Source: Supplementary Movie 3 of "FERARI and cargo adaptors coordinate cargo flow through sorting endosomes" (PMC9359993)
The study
The authors film endosomes in the intestinal cells of living C. elegans and in cultured human cells. They ask how small vesicles carrying different Rab proteins behave around sorting endosomes marked by SNX1, and what a protein complex called FERARI does there.

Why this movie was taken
It is the worm recording for Rab5. Young adult worms, immobilised with levamisole, express GFP-Rab5 (green, Rab5-positive vesicles and compartments) and mCherry-SNX1 (red, SNX1 sorting compartments) in the intestine. The file holds two clips from wild-type (mock) worms and one from an ehd1(RNAi) worm, in which the FERARI member EHD1 is knocked down. The clips seem to follow one another, probably wild type first; this order is not certain. Each is a small crop (about 70 x 70 pixels) of a single-plane Airyscan confocal movie, about 1 s per frame, and is repeated three times. Arrows added by the authors mark vesicles of interest. Brightness and contrast were adjusted to show faint vesicles. No scale is given for the movie.

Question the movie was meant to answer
How do Rab5 vesicles move relative to SNX1 compartments over time, and is this the same or different when EHD1 is knocked down?

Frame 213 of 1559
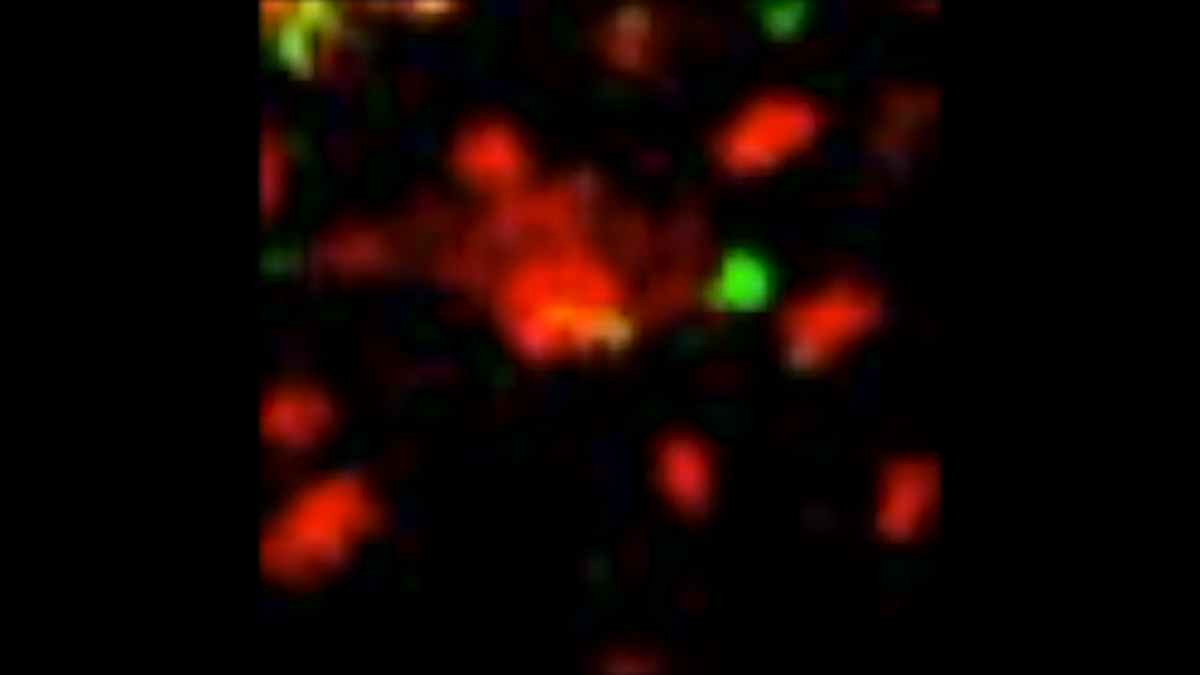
Intestinal cells of the worm constantly take up membrane and cargo and sort it through endosomes. Rab5, a small GTPase, marks early endosomes and the vesicles that fuse with them. SNX1, a sorting nexin that binds and curves membrane, marks compartments where cargo is drawn into tubules for recycling or retrieval. In earlier work, FERARI combined Rab binding, tethering and SNARE-assisted fusion with EHD1, an ATPase that cuts membrane tubes in vitro (PMC6281616). The experiment asks whether Rab5 vesicles pass by SNX1 compartments, fuse into them, or touch and leave again, and whether losing EHD1 changes that.

This crop is from a wild-type cell, as the title "wild-type 1" before it says. SNX1 membranes are spread as separate round or elongated compartments around one larger, irregular structure, whose dimmer extensions could be tubules or neighbouring membranes partly out of focus. Rab5 occupies far fewer sites and is mostly distinct from SNX1: one strong Rab5 structure lies free between the large compartment and a smaller neighbour. At the large compartment's edge, however, Rab5 signal overlaps SNX1 in a small patch. That patch could be a docked vesicle, a Rab5 domain on the compartment itself, or a vesicle just above or below it, closer than the optics can separate. Only its behaviour over the coming seconds can tell.

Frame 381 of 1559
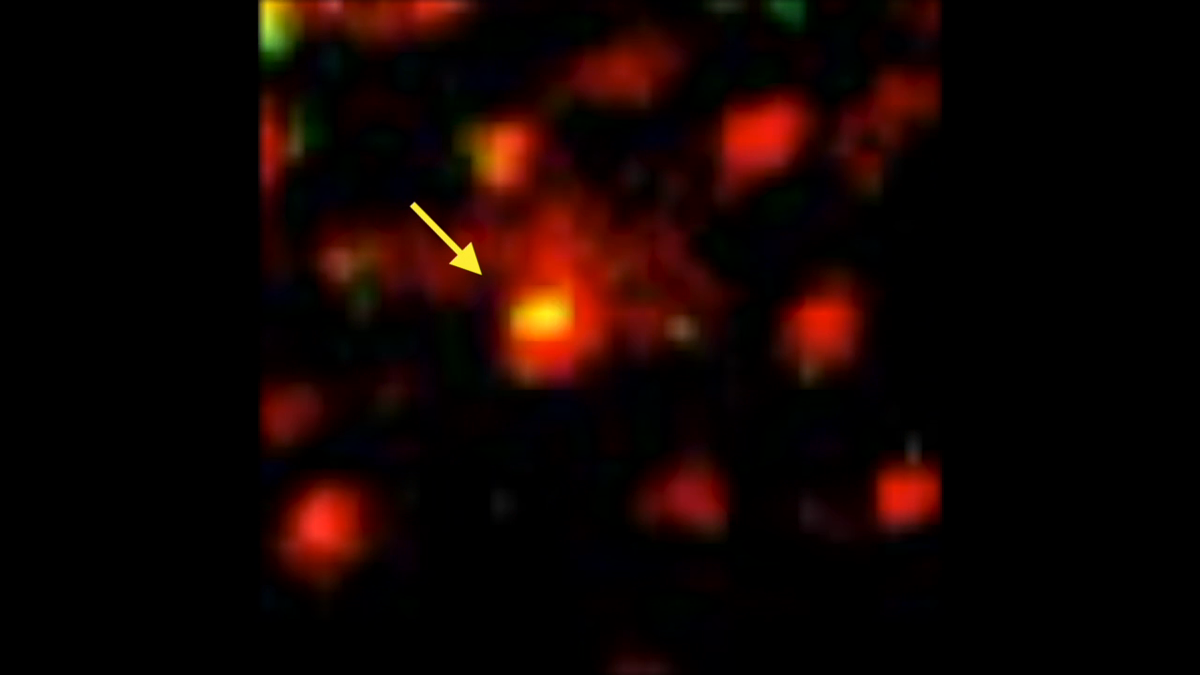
The free Rab5 vesicle docks on the large SNX1 compartment and is held there. For about 5 s it waits beside the compartment. Over the next three or four views, about 1 s apart, its own place empties while strong Rab5 appears on the compartment's near side, then across its middle, then at the opposite flank. One vesicle crossing over, under or along the SNX1 membrane is the simplest reading, though a single plane cannot prove identity.

Rab5 then stays at this flank for about 25 s, at first compact and overlapping SNX1, later partly protruding, then drawn out along the rim. A vesicle held by tethers, which FERARI could supply, would look like this. So would limited fusion in which Rab5 keeps its own domain; full collapse should probably have spread or dimmed the signal early.

The flank loses most of its Rab5 within one view, and small free Rab5 spots appear on two sides of the compartment just afterwards, so release is plausible but not followed. Rab5 then sits at other sites on the membrane. The clip restarts with the free vesicle back in place, so the present overlap is the same encounter replayed.

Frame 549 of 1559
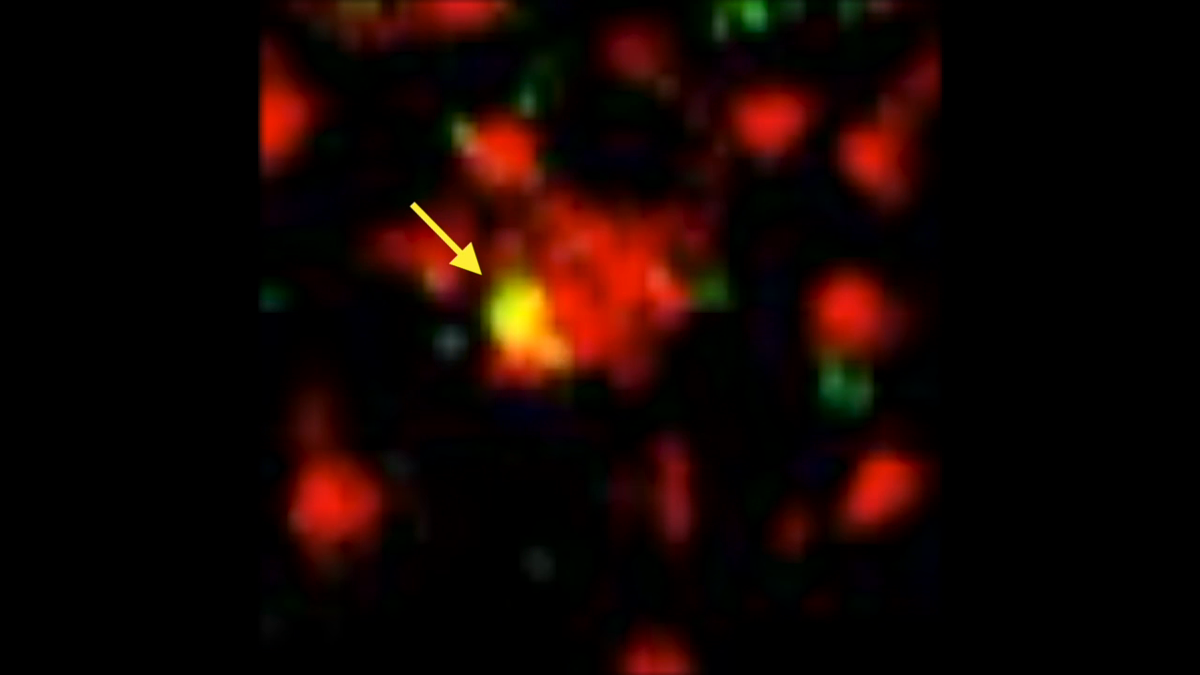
The compartment keeps its Rab5 vesicle at the flank for some 20 s more in this replay, but the amount of Rab5 there is not constant. The overlapping spot shrinks to a small one protruding from the rim for a few seconds, then grows larger and brighter than before and stretches along the edge. Weak Rab5 strands reach toward the rim from the small neighbouring SNX1 compartment as it regrows. More Rab5 membrane may have joined, Rab5 may have been recruited again, or the vesicle may have tilted back into focus.

Rab5 then disperses: the patch spreads along the rim, and in the next view almost all of it is gone. Small Rab5 spots appear just outside the lower edge and some distance beyond the flank. The lower spot moves onto the edge for a couple of views and off again, a much shorter contact than the marked one. The spots could be released or divided vesicles, or separate ones arriving.

The clip then restarts: the free vesicle is back, crosses from the far side and again holds the flank in the current frame. This is the same docking event. Lasting contact here fits tethering, but does not demonstrate fusion or any FERARI role.

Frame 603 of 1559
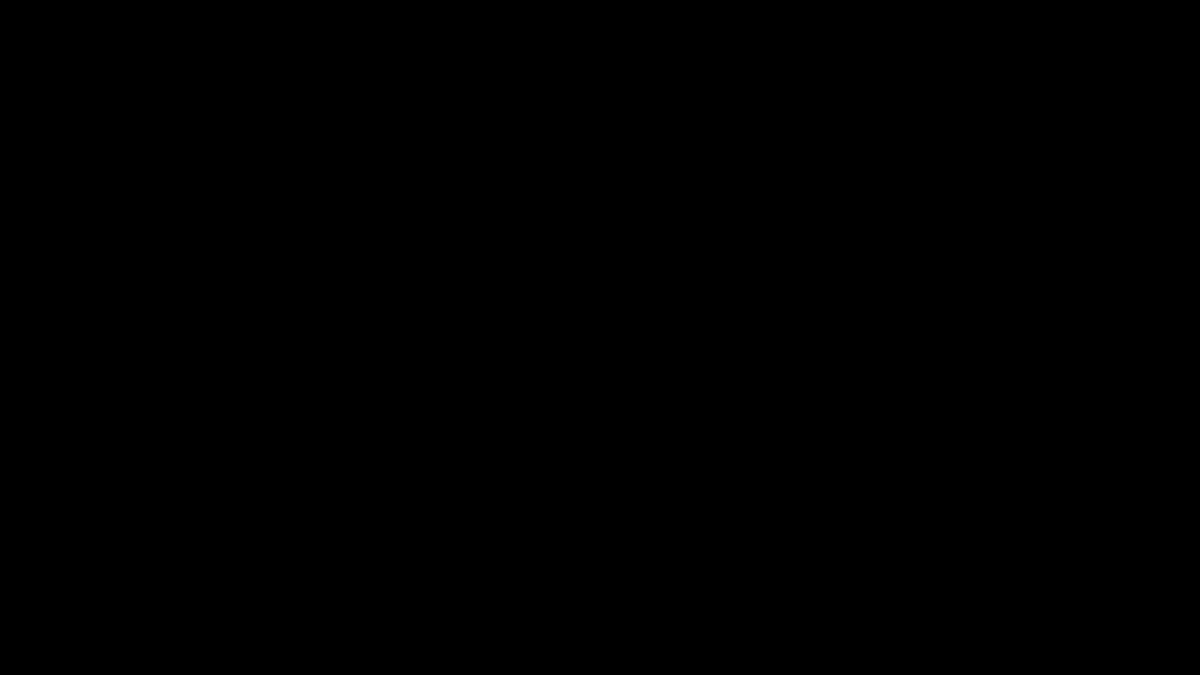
The large SNX1 compartment holds Rab5 at its flank for some seconds more, then loses most of it. The marked Rab5 patch begins at the outer rim, later overlaps SNX1 more fully, spreads along the edge and then fades sharply within one view, about 1 s, leaving only weak signal. Such an abrupt end fits a vesicle letting go or breaking up better than slow Rab5 loss. Free Rab5 spots are seen just below the compartment and out beyond the flank in the next views, and could be its products. Their paths from the flank are not seen, so partial fusion followed by Rab5 loss, or movement out of the focal plane, also remains possible.

The compartment remains a site of Rab5 contact. The Rab5 structure just outside its lower edge moves onto that edge for a couple of views and away again. Rab5 then becomes strong at the opposite edge, while the flank side regains a patch lower down. These are probably brief vesicle contacts at several sites, although resident Rab5 domains could also shift or reload.

This is the last replay of the one encounter, not a further docking. The blank frame ends the clip and says nothing about the cell.

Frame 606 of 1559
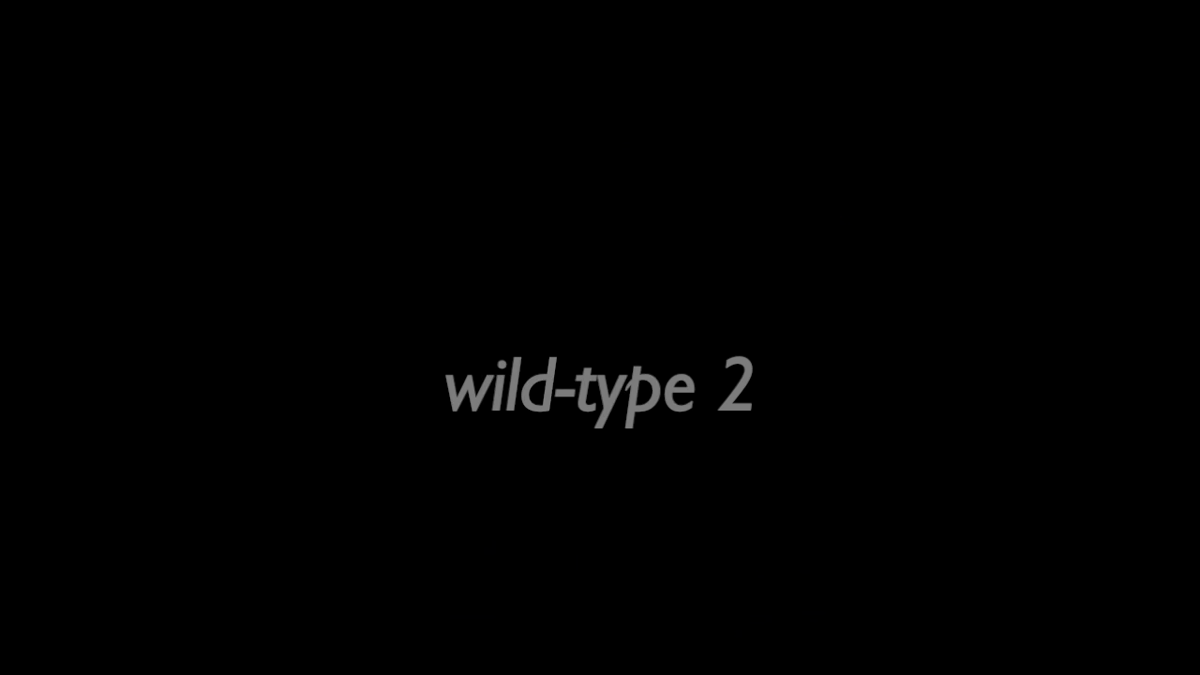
No endosome is in view here: the title "wild-type 2" introduces the second clip, so this interval shows no biological change. The compartment followed so far came from a wild-type cell with EHD1 present. Its loss of Rab5 at the flank was a real step inside the recording, seen in every replay several seconds before the clip stops; only the blank frame marks the clip's end.

The coming clip is a separate recording, so its vesicles and SNX1 compartments should not be matched to the earlier ones. It tests whether the first encounter was typical: if a Rab5 vesicle again stays at an SNX1 rim for many seconds and then leaves or loses its signal, prolonged but reversible contact becomes a better description of the wild-type state. A visible departure would be especially useful, since the first clip could not separate release from fusion, Rab5 loss or focal drift. The role of EHD1 must still wait for the knockdown.

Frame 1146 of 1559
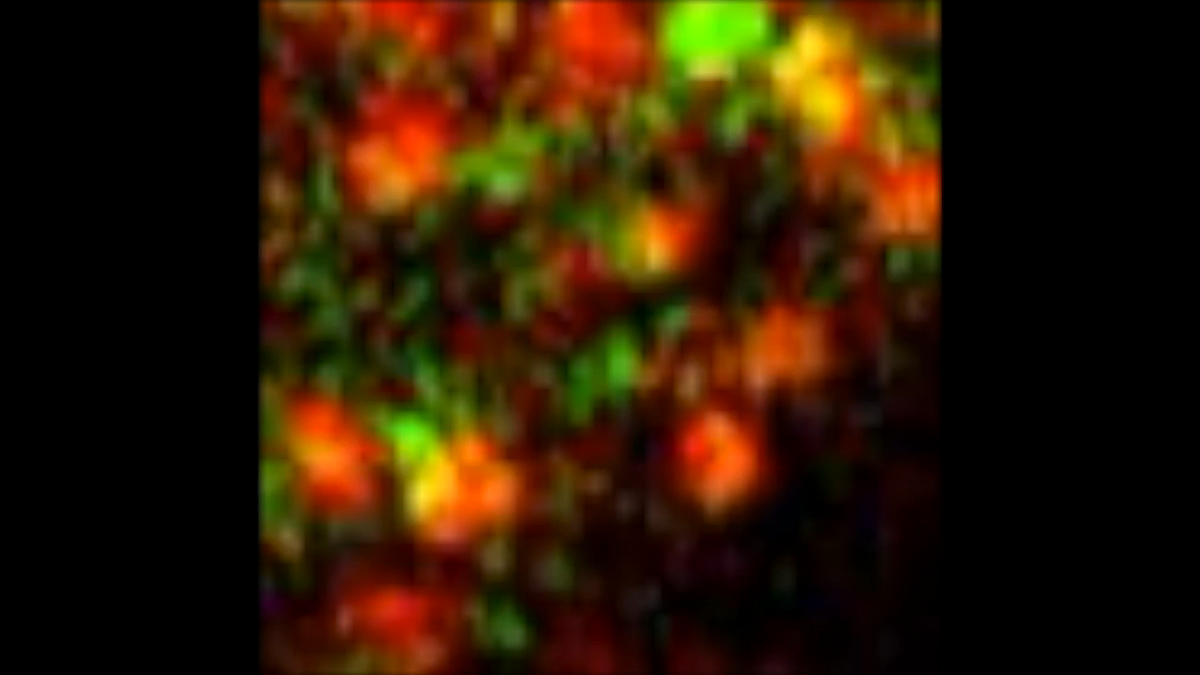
In the second wild-type clip a Rab5 vesicle docks on an SNX1 compartment, stays about 16 s and comes off. A free Rab5 vesicle first lingers beside a lower SNX1 compartment for about 16 s without docking. It vanishes as a Rab5 vesicle appears in the space above, perhaps the same one, reaches the side of the upper compartment and settles on its lower edge. It stays compact there, partly overlapping SNX1 and partly protruding. Then only a thin Rab5 strand points outward, and a free Rab5 spot lies about a compartment's width away, while SNX1 stays behind. A spot is back near the edge for one view before free Rab5 drifts toward the lower compartment. This is the clearest approach, hold and departure so far, as expected for reversible tethering or brief fusion. The clip plays three times, so it is one encounter.

The next title reads rme-1(RNAi). RME-1 is the worm's EHD1 ortholog (PMC1793994), so the present field is the knockdown. Beside one SNX1 compartment, a Rab5 patch lies in the gap facing a neighbour and continues into a strip of overlap along the flank; Rab5 also covers one side of a small central SNX1 compartment. Whether these contacts last is not yet visible.

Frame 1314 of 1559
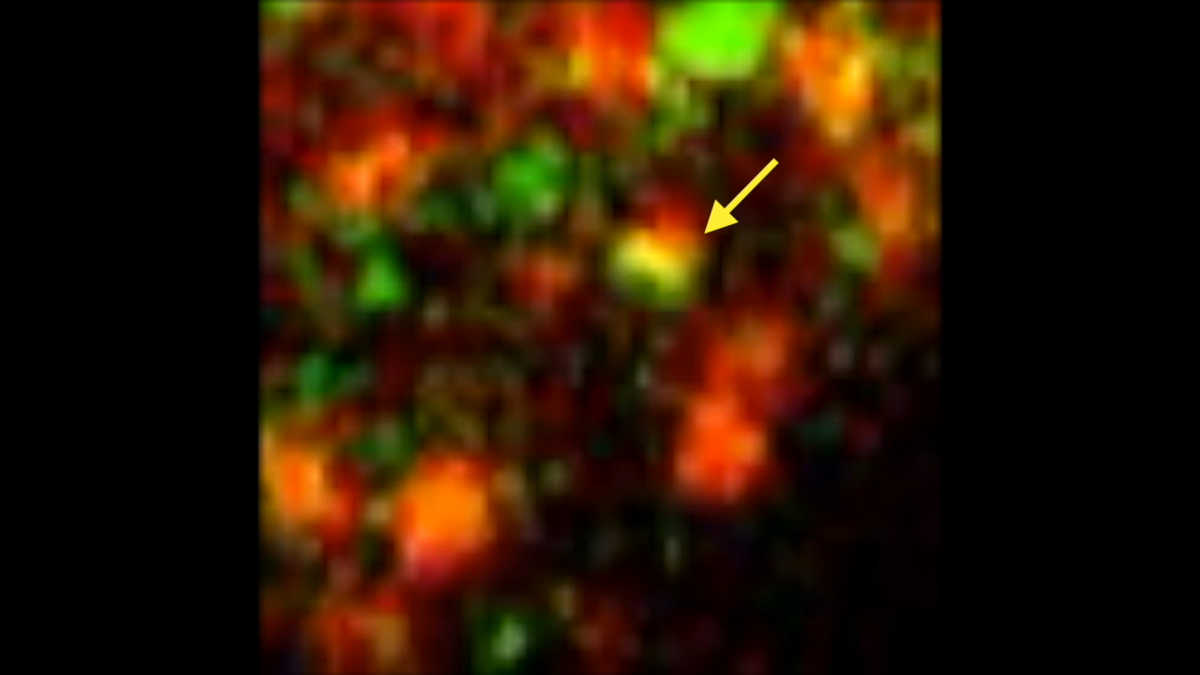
With EHD1 (RME-1) knocked down, Rab5 keeps moving among SNX1 compartments and holds none of them for long. The authors' arrows follow Rab5 from the flank noted earlier to a free spot in the open cytoplasm, then onto the small central compartment for about 3 s. A compact spot next sits free above it, Rab5 returns to its upper edge, shifts to its lower half, and is off below it after about 4 s. Rab5 then overlaps the next SNX1 membranes for about 3 s, returns as a free spot to the gap between them and touches the next ones again. SNX1 stays in place throughout.

In the wild-type clips the marked Rab5 stayed at one rim for about 16 and 25 s, so these short touches suggest weak or failed tethering. Identity is not certain: the central compartment keeps some Rab5 while the free spot is above it, and the flank still carries strong Rab5 when the free spot is first seen, so several vesicles could be involved.

Rab5 at the flank falls after about 10 s while SNX1 does not, which argues against a stable resident domain. The clip has since restarted, and the current overlap of the central compartment's lower half is a replay.

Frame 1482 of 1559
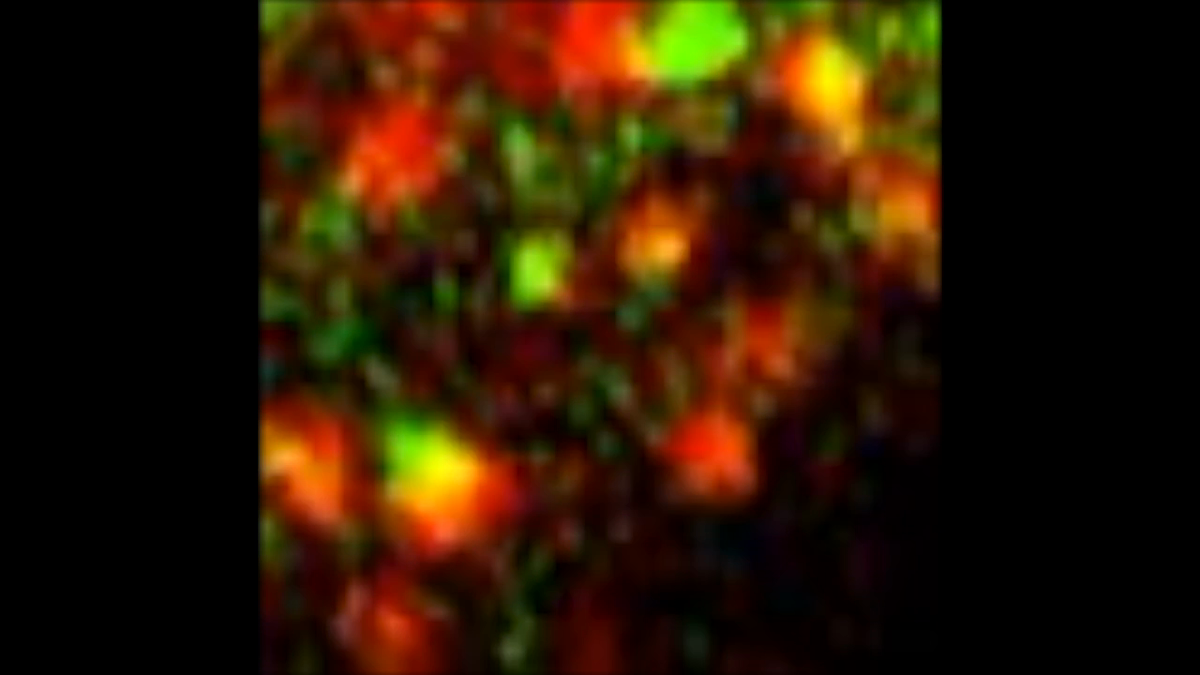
The Rab5 vesicle leaves the small central SNX1 compartment within a second or two and moves on to touch the next one in the EHD1-depleted cell. Rab5 overlaps the compartment's lower half, then sits as a separate spot below it, then overlaps the next SNX1 membranes for about 3 s. It next reappears as a compact spot in the gap between the two, where it lingers for about 4 s, and then meets the lower membranes again. The SNX1 membranes stay behind each time. A full replay follows, so the later approach to the central compartment's upper side is the start of the same visit, not a new one. The free Rab5 spot beside the compartment now is the beginning of one more replay.

This strengthens reversible contact over full collapse, although two vesicles at different depths remain possible. Rab5 can therefore still reach SNX1 membranes and come off them with EHD1 reduced. What seems to be missing is the long hold seen in wild type: a vesicle waiting in the gap, close to two compartments yet settled on neither, is what weak tethering would look like. That rests on one encounter with unknown residual EHD1.

At the flank noted earlier, strong Rab5 is lost in each pass and returns only when the clip restarts.

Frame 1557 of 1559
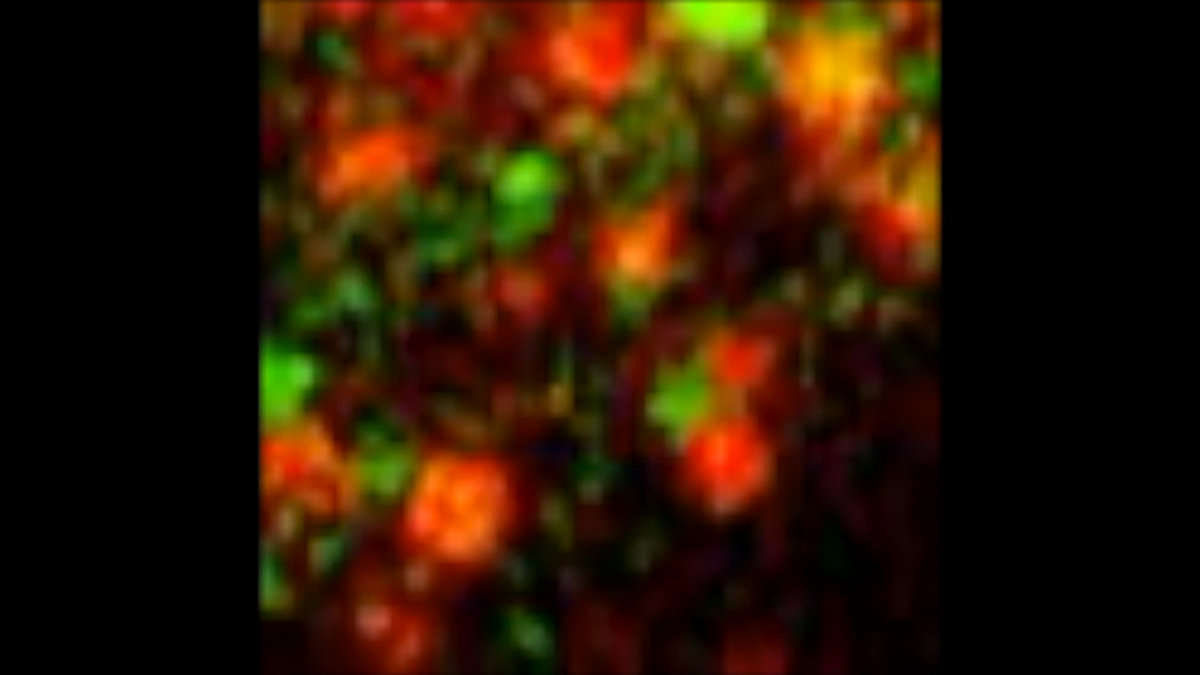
A Rab5 vesicle apparently passes from one SNX1 compartment to the next without settling, now in one continuous order. Free Rab5 beside the small central compartment is followed by Rab5 across its near side, a free spot above it, Rab5 at its upper edge, and then overlap with its lower half. Each contact lasts only 3 to 4 s. SNX1 then remains with little Rab5, while a compact Rab5 spot touches the next SNX1 membranes, withdraws into the gap between the two for about 4 s, meets the lower membranes again and ends against their side. This fits brief, reversible touching with little stable tethering. However, the central compartment keeps some Rab5 while the free spot sits above it, so that spot could have bypassed it and become the later one.

At the flank, strong Rab5 disappears early while SNX1 persists, and only weak Rab5 returns nearby, so Rab5 loss is not just a replay effect.

With EHD1 reduced, contact and apparent departure therefore still occur, but the wild-type hold of about 16 to 25 s is not seen. This supports a role for EHD1 in keeping Rab5 vesicles at SNX1 membranes. One knockdown encounter, chosen by the authors, cannot measure frequency or typical dwell time.

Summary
Intestinal cells pass internalised cargo through endosomes. Rab5 marks early endosomes and vesicles that fuse with them; SNX1 marks sorting compartments that draw cargo into tubules. The movie holds three titled clips, each replayed, so it shows three main encounters. Times assume about 1 s per recorded view. In wild-type 1 (213 to 603) a free Rab5 vesicle moves onto a large SNX1 compartment, crosses to its opposite flank and is held there for about 25 s (381, 549). Rab5 then drops within one view, with free Rab5 spots appearing nearby.

In wild-type 2 (between 606 and 1146) a Rab5 vesicle arrives at an SNX1 compartment, stays on its edge for about 16 s and comes off, with free Rab5 then seen about a compartment's width away. The last clip, titled rme-1(RNAi), the worm EHD1 knockdown, runs from 1146 to 1557. Marked Rab5 touches a small SNX1 compartment for only 3 to 4 s at a time (1314), lies free between compartments and touches the next ones (1557).

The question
The movie answers this for single examples. In wild type, Rab5 vesicles approach SNX1 compartments, stay at one edge for about 16 to 25 s and then leave or lose their signal while SNX1 remains. Departure is clearest in wild-type 2. This fits reversible tethering or brief fusion, often called kiss-and-run, better than full collapse, but the images cannot show whether membranes fused. With EHD1 knocked down, contact and departure still occur, but the marked Rab5 keeps moving and no hold longer than about 4 s is seen. So the behaviour differs, and EHD1 probably helps keep Rab5 vesicles docked. The comparison rests on two wild-type vesicles and one knockdown path chosen by the authors, followed in a single plane. The brighter display background of the knockdown clip makes identity harder to follow.

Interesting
First, in the knockdown one Rab5 vesicle may visit neighbouring SNX1 compartments in turn (1314, 1557). If wild-type tethers normally hold a vesicle long enough to exchange cargo, such short visits might transfer little. Confidence is low to moderate, because identity was not continuous. Fast volumetric imaging with photoconverted Rab5 and a labelled cargo would test this.

Second, Rab5 leaves an SNX1 flank abruptly in wild-type 1 (before 603), after shrinking and regrowing during the hold, and a flank in the knockdown loses Rab5 after about 10 s (after 1146), while SNX1 persists. Rab5 may detach after GTP hydrolysis, or a vesicle may leave or divide. I am fairly sure of the signal loss, but not its cause. Following Rab5 with a membrane or cargo marker, and using GTP-locked Rab5 or depleting a Rab5 GAP, could separate these.

Third, losing EHD1, known as a membrane-cutting ATPase (PMC6281616), might have been expected to trap vesicles on SNX1 membranes by blocking their release. Here contacts look shorter instead, which would fit a role for EHD1 in stabilising the docked state or the whole tether. Confidence is low with one knockdown example. Blinded dwell times from many worms, with rescue by normal or ATPase-dead RME-1, would test it.

